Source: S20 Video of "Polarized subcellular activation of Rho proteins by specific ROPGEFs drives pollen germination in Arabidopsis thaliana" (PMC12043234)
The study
The authors use live imaging and mutants of Arabidopsis thaliana to ask which ROPGEFs, proteins that activate the small GTPases called ROPs, act in pollen germination, and how ROP activity and calcium behave in that process.

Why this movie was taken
It is the wild-type (Col-0) recording of calcium in pollen; a separate movie shows a gef8 mutant. One pollen grain is shown, on solid germination medium with 24-epibrassinolide at 22 °C. It expresses the calcium indicator RGeco1 from the LAT52 promoter (brighter when calcium rises). This is single-channel confocal imaging, shown in false colour; no colour key is given, but the scale appears to run from dark blue (low) through cyan, yellow and red to white (high). One panel; frames about 5 s apart. The printed clock runs from -15.0 to 0.9 min, relative to a reference time set by the authors. Scale bar 10 µm.

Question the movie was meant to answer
How does the calcium signal in a wild-type pollen grain vary over time and across the cell during germination?

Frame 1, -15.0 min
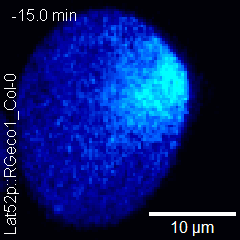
The pollen grain is a large vegetative cell carrying two sperm cells inside a patterned wall. To germinate, it must rehydrate, choose one site on its surface and push a tube out there. From other work, ROPGEFs load ROPs with GTP at a patch of plasma membrane, and active ROP directs actin and secretion. Calcium entering through membrane channels is thought to work with ROP, helping to regulate vesicle fusion and actin turnover. The vegetative cell makes RGeco1 from the LAT52 promoter, so this movie asks when and where its cytosolic calcium rises; the gef8 mutant tests whether that pattern depends on a ROPGEF.

The grain has not germinated: its outline is a smooth oval with no tube. Yet its calcium signal is already polarized. RGeco1 is strongest against one flank and fades over several micrometres into the interior, while most of the grain stays low. That gradient fits calcium entering or being released near this cortex and being buffered or pumped away as it spreads, and the flank is probably the future germination site. RGeco1 is not ratiometric, so cytoplasm or sensor concentrated there could contribute; changes over time should help separate these. A single frame cannot show whether the signal is steady or pulsing.

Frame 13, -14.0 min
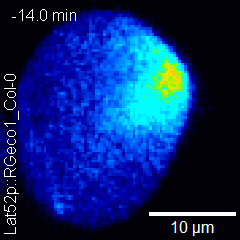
The grain's calcium signal is dynamic, and over this minute it rises at the flank that was already polarized. RGeco1 there dims slightly to a low near -14.6 min, then climbs steadily for about 35 s, to well above its starting level by -14.0 min. The strongest rise stays just beneath the same cortex, and the shoulder of raised signal widens into the neighbouring cytoplasm while the far side of the grain remains low. That fits a local source, probably channels in the plasma membrane there, delivering calcium faster than buffers and pumps remove it, so the ions reach further before being cleared. Release from internal stores near that cortex could look the same.

A fixed concentration of sensor cannot explain a climb this fast, so calcium probably drives it, although cytoplasm moving into the flank could add some signal. No tube has emerged, so the rise precedes visible outgrowth. One dip and rise does not yet establish an oscillation.

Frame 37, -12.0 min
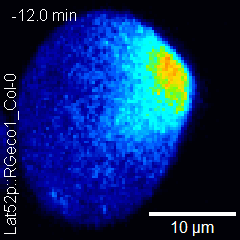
The grain's calcium is now pulsing at one fixed site. RGeco1 at the polarized flank climbs until about -13.9 min and stays high, with small ripples, for nearly a minute. It then collapses within about 15 s to a low near -12.8 min, and just as abruptly jumps within about 10 s to a new peak by -12.6 min. A second, shallower dip near -12.2 min follows before it recovers by -12.0 min. The deep trough comes about 1.8 min after the first, which suggests repeated pulses, though two do not establish a regular period.

Even at the trough the flank stays above the rest of the grain, so calcium delivery there probably weakens rather than stops. A long plateau ended by a fast fall and a fast return would fit channels shutting and reopening together, perhaps through calcium feedback, while pumps quickly clear what has entered. By -12.0 min the flank is nearly as bright as on the plateau, yet the raised zone reaches 1 to 2 µm less deep and the deeper cytoplasm is dimmer, so the gradient is steeper. That argues against a grain-wide change in focus or sensor. No tube has emerged, so the pulses do not need visible tube growth.

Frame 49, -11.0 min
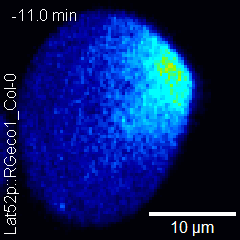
The grain goes through another calcium pulse at the same cortical site, but a smaller one that comes sooner. RGeco1 at the flank stays high until about -11.8 min, falls sharply within roughly 10 s and stays low to about -11.4 min. It then recovers over some 20 s to a weaker peak near -11.1 min and is slipping again by -11.0 min. This trough follows the last deep one by only about 1.2 min, against 1.8 min before, so the pulses repeat but are not evenly timed.

The drop is again fast, as at -12.9 min, but this refill is slower, so calcium delivery seems to shut down more uniformly than it restarts. The near-cortex peak collapses first, and the shoulder reaching inward shrinks after it; recovery starts again beside the cortex. That order fits a source at or near the plasma membrane that weakens and then strengthens, while pumps and buffers clear calcium already in the cytoplasm. The far cytoplasm stays low, and no tube has emerged.

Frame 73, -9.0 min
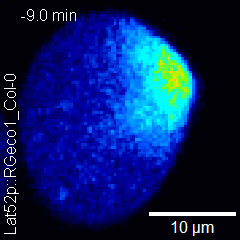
The grain empties and refills its calcium zone once more, and this pulse is much stronger than the weak one before it. RGeco1 at the flank sinks by -10.9 min and stays low for about 40 s, to roughly -10.2 min. It then climbs for another 40 s to a peak near -9.6 min and declines to a partial low near -9.1 min, still above the trough. The middle of this trough comes about 1 min after the last, so the spacing is similar this time, while the rise from trough to peak is about two and a half times larger. The site's calcium delivery is therefore probably adjustable, perhaps through how many channels open together, rather than all-or-none.

At the peak, raised calcium reaches deeper into the cytoplasm, and it retreats as the peak fades; the opposite side stays low throughout. Clearance thus still confines even a large pulse. The maximum also sits about 1 µm nearer the blunt corner of the flank than at -11.0 min, possibly a source becoming more focused, but one small shift is weak evidence. No tube has emerged.

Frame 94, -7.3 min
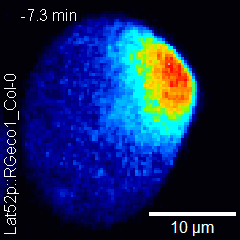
The grain now holds calcium up between pulses, then climbs in steps to a large peak. RGeco1 at the flank edges up from -9.0 min to about -8.6 min and stays near that level, with small ripples, to about -8.0 min. It then rises in steps over roughly 35 s to a peak near -7.4 min and has only just begun to ease at -7.3 min. No deep trough appears in this stretch, although the last two came about 1 min apart, so delivery and clearance probably stayed close to balance before more channels opened or pumping fell behind. Steps rather than one jump would fit groups of channels joining in turn.

The rise is strongest just under the cortex, and the raised zone is slightly broader inward by -7.3 min even as the cortical level eases, as expected if calcium spreads from a source at the membrane. The opposite side stays low, which argues against a grain-wide change in sensor or focus. The peak spans a wide stretch of the flank, about 9 µm, which weakens my suggestion that the source was narrowing toward the corner. Still no tube has emerged.

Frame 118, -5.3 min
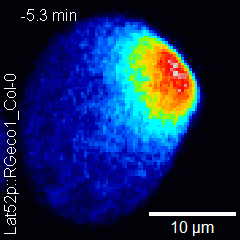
The grain drains its calcium zone partway, then rebuilds it in two steps to a level above the earlier surge. RGeco1 at the flank falls to a trough near -6.6 min, recovers within about 15 s to a peak near -6.3 min, then eases gradually to a shallow low near -5.7 min. From there it climbs to its highest level so far, just beneath the cortex, at -5.3 min. Even at the trough the flank remains strongly raised, so calcium delivery probably weakened without stopping. The second dip is smaller, and the next rise starts from an already high level. Incomplete clearance between bursts of channel opening could produce such stacking, though stronger influx alone would also fit.

By -5.3 min raised calcium spreads deeper into the cytoplasm and along the cortex, but the opposite side stays low, so clearance still confines this larger pulse. Sensor-rich cytoplasm gathering at the flank could add to the slower increase. The corner of the grain lies perhaps a few tenths of a micrometre further out, too little to distinguish bulging from drift; no tube has emerged.

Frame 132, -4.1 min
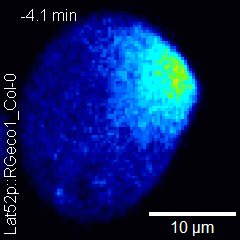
The grain adds one more burst and then clears most of its largest calcium load so far, in steps. RGeco1 at the flank dips briefly, then rises to a higher maximum near -5.0 min, close to the top of the display scale just beneath the cortex. It then drops over about 20 s from -4.9 min, holds an intermediate level from about -4.6 to -4.3 min, and drops again by -4.1 min. Two falls around a pause suggest that calcium delivery weakens in stages, perhaps as groups of channels close at different times, with pumps and buffers briefly matching what still enters.

The raised zone shrinks from its inner side toward the cortex, and the last strong signal lies just beneath the membrane near the corner. That fits a source that remains weakly active there, although calcium release from nearby stores could look similar. This reversal shows that the build-up to -5.0 min was mostly calcium, weakening my suggestion that gathering cytoplasm contributed much. The opposite side stays low, and no tube has emerged, so even this large pulse was not immediately followed by visible outgrowth.

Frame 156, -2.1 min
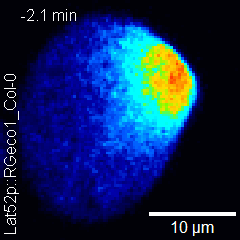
The grain keeps its calcium site at a low, leaky level for more than a minute and a half, then fires another pulse. RGeco1 at the flank falls further by -3.8 min, rises weakly by -3.6 min and holds that modest level to about -2.9 min. It dips near -2.7 min, rises weakly again near -2.6 min and dips once more near -2.4 min. It then surges within about 15 s, and by -2.1 min calcium is high along roughly 8 µm of cortex and several micrometres inward, though still below the peaks at -7.4 and -5.0 min.

This pulse starts from a low level, so a large surge does not need the incomplete clearance I suggested before -5.3 min. Many channels probably opened nearly together, perhaps after recovering from inactivation during the lull; refilled internal stores could contribute instead. The two weak rises may be openings that failed to recruit their neighbours.

The far cytoplasm stays low, and the flank remains raised even at the troughs, so the polarity persists between pulses. A small spot near the pole opposite the flank, brighter than its surroundings since -15.0 min, fades from view by the end of this interval; it did not rise and fall with the flank, so it is probably a separate compartment or a bright organelle. No tube has emerged.

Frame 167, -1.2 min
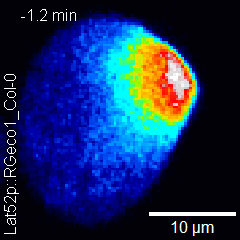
The grain does not clear its last pulse this time; it builds on it, raising calcium in steps for about 45 s. RGeco1 at the flank eases to a shallow low near -2.0 min, steps up at -1.8 min and holds that level to about -1.6 min. It steps up again by -1.4 min, dips for one frame and climbs within about 10 s to near the top of the display scale at -1.2 min. Delivery probably outran clearance a little more with each step, as further groups of channels opened, perhaps through calcium feedback, although stores near the cortex could also have released calcium. This resembles the stepped climb to -7.4 min, so pulses can start from a high or a low level.

The maximum lies just beneath the same cortex, while the raised zone reaches about 1.5 µm further inward and the mid-grain cytoplasm brightens faintly. The far side stays low, so clearance still confines even this load. The grain's corner has not moved outward, and no tube has emerged.

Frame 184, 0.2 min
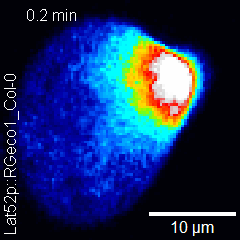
The grain breaks out at the site its calcium had marked for 15 minutes, and its strongest calcium surge accompanies the breakout. RGeco1 at the flank stays high to about -0.8 min, falls to a low between -0.7 and -0.5 min, then steps back up by -0.4 min and fluctuates at a moderately high level, with the outline still smooth in the last frame before breakout. Within the next 5 s, by 0.2 min, the flank bulges roughly 1 to 2 µm outward with a concave shoulder beside it, and the signal beneath saturates over several micrometres, so its true peak is hidden. No gradual calcium rise leads into this step. This supports the flank as the germination site.

Such fast bulging suggests turgor pushing through wall that had been locally weakened. Stretched membrane could open calcium channels, or calcium could trigger secretion that helps the wall yield; these frames do not show which came first. Earlier large pulses produced no bulge, so calcium alone was probably insufficient. The far cytoplasm has brightened slightly since -1.2 min but stays low, so even this surge remains local.

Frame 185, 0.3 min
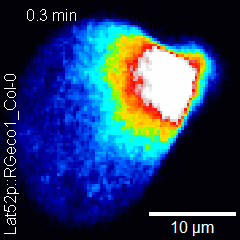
The grain keeps pushing out its new bulge while calcium floods further back into the cytoplasm. In about 5 s the bulge extends roughly 1 µm more and its concave shoulder sharpens, so the outgrowth is continuing rather than springing back. That rate, if sustained, would exceed the usual growth of Arabidopsis tubes reported elsewhere, which fits turgor driving cytoplasm through a yielding wall more than steady tip growth supplied by secretion.

RGeco1 now saturates along more of the flank, and the raised zone spreads about 2 µm inward. Diffusion of buffered calcium could cover that distance without a self-propagating wave. Delivery still outpaces clearance, but the far side stays low.

The bulge's outermost rim is dimmer than the saturated cytoplasm behind it. Probably little sensor-bearing cytoplasm fills that thin rim yet, so this does not show low calcium at the tip. Stretch-opened channels and calcium-triggered wall yielding both remain possible, perhaps reinforcing each other.

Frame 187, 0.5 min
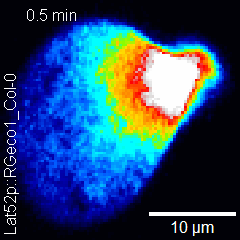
The grain is now spreading its calcium load through the cell while cytoplasm fills the new bulge. Over about 10 s, RGeco1's saturated zone retreats by up to 1 µm on its inner side, yet moderate signal advances 1 to 2 µm inward and the deeper cytoplasm brightens step by step. Opposite trends argue against a change in focus and fit calcium diffusing outward as local delivery slackens, though saturation hides the true peak. Release from internal stores could help raise the interior. The far side also rises faintly, so clearance no longer confines the surge as tightly as in earlier pulses.

The bulge tip advances only about 0.4 µm, while the grain body slides back about 0.3 µm as if pushing off. The tube therefore lengthens by perhaps 0.7 µm, at roughly a quarter of its previous rate, and is now indented on both sides like a young tube tip. Such a sharp slowing fits an initial turgor-driven burst that is easing, though the interval is short. The formerly dim rim brightens strongly, supporting the idea that it contained little sensor-bearing cytoplasm, although calcium rising there could contribute.

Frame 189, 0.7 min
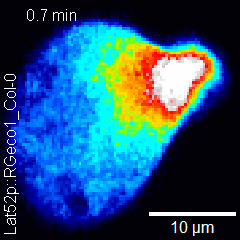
The grain is now redistributing calcium through the whole cell while the peak shifts into the young tube. RGeco1's saturated zone shrinks by about 1 µm on its inner side over 10 s, and the moderately high signal along the lower flank also pulls back. The far cytoplasm, low for 15 minutes, meanwhile brightens in both steps, reaching close to the opposite wall. Falling near the source while rising far away fits buffered calcium diffusing down its gradient as delivery eases and clearance lags. Release from internal stores could help, but no separate far hotspot or sharp wavefront appears.

Saturated signal advances roughly 0.7 µm into the bulge, so calcium is high close behind the new tip. This could reflect a source moving with the tip membrane, or simply sensor-bearing cytoplasm filling the outgrowth. The tip itself gains only about 0.3 µm, supporting the view that the initial turgor-driven burst is easing; stiffening of new wall might contribute. A dark patch in the far cytoplasm stays dim, perhaps an organelle excluding the sensor.

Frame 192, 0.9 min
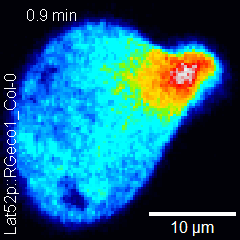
The grain is winding down its breakout surge: calcium drains at the germination site while the rest of the cell keeps filling. Over about 15 s, RGeco1's saturated zone shrinks in steps from roughly 6 to 3 µm across, while the far cytoplasm brightens up to the opposite wall and becomes nearly even. Delivery has probably slackened while buffered calcium still spreads. Some cytoplasm by the far wall now exceeds patches nearer the source, so uneven organelle exclusion or some store release may add to simple diffusion.

The remaining peak lies at the tube's base rather than its tip, which weakens my suggestion that the source was moving with the tip membrane. The tip barely advances, so the initial burst has paused, and steady tube growth is not yet shown.

The far dark patch stays dim as its surroundings brighten, supporting sensor exclusion, perhaps by a vacuole, which in other Arabidopsis pollen enlarges opposite the germination site (PMC4404733), or by a sperm cell, where LAT52 is not expected to be active.

Overall, this wild-type grain pulses calcium irregularly at one fixed site, then raises it strongly throughout the cell within a minute of breakout.

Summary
To germinate, the pollen grain's vegetative cell must choose one cortical site and push a tube through its wall there. RGeco1 shows calcium already polarized to one flank at -15.0 min, before any tube. Until breakout this flank pulsed irregularly: deep troughs were about 1 to 2 min apart at first, then came longer plateaus and stepwise rises and falls, with the largest peaks near -7.4, -5.0 and -1.2 min and a lull between about -4.0 and -2.4 min. The signal stayed raised at the flank between pulses and low on the far side. Deeper cytoplasm followed the cortex by about 5 to 10 s. This fits a local source, probably membrane channels, opposed by pumps and buffers, though nearby stores could contribute. In other Arabidopsis pollen, large calcium oscillations concentrating at the aperture also precede tube protrusion and depend on the osmosensing channels OSCA2.1 and OSCA2.2 (PMC11136663).

At 0.2 min, within one 5 s step, the same flank bulged out with the strongest surge, which saturated the display. The tip advanced about 3 µm in 15 s, then nearly stalled. Meanwhile, the peak shrank and the far cytoplasm brightened, as if buffered calcium spread while delivery eased. Turgor acting on locally yielding wall probably drove the breakout. ROP activity was not imaged, so its role comes from other work.

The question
The movie answers partly. For this grain the pattern is clear: calcium is raised at the future germination site for 15 min, fluctuates irregularly, peaks with breakout and then rises cell-wide. The frames at -15.0, -9.0 and -4.1 min show the persistent site at different signal levels; 0.3 min shows the saturated surge with the far side still low; and 0.9 min shows signal throughout the grain.

It does not show whether calcium causes breakout, since surge and bulge appear in the same interval. It cannot give absolute levels, the true peak, the onset of polarity or sustained tube growth. One wild-type grain also cannot show typical behaviour or dependence on GEF8. The companion gef8 grain also polarizes, fluctuates and begins to emerge, but its far side stays low to 0.9 min; one grain of each, with no check that the display scales match, cannot assign that difference to GEF8.

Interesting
1. The flank became more angular and roughly 0.5 to 0.7 µm more prominent between -15.0 and -4.1 min, which my earlier notes treated as too small to call. Its wall may yield slowly before breakout, although drift or focus could explain this (low confidence). Kymographs with a wall or membrane marker, aligned to calcium pulses, would test it.

2. From breakout to 0.9 min the grain's body slid about 1 µm away from its bulge while the sides beside the bulge drew in by a similar small amount. The tube may have pushed the grain back against the medium, and this shift explains much of the apparent flattening, so deflation of the body is not established (moderate confidence in the shift, low in the cause). Three-dimensional volume imaging with fixed position markers, at altered external osmolarity, would test it.

3. The strong cell-wide rise came only as the local peak shrank, with some far patches brighter than cytoplasm nearer the source. This suggests diffusion, perhaps plus store release (moderate confidence in spread, low in stores). Breakout was also much faster than the slow early bulging reported for Arabidopsis pollen (PMC4404733), so longer recording is needed to tell whether this grain went on to grow, stalled or burst. Faster imaging with a ratiometric or lower-affinity sensor, an ER calcium sensor and channel blockers would separate the calcium sources.

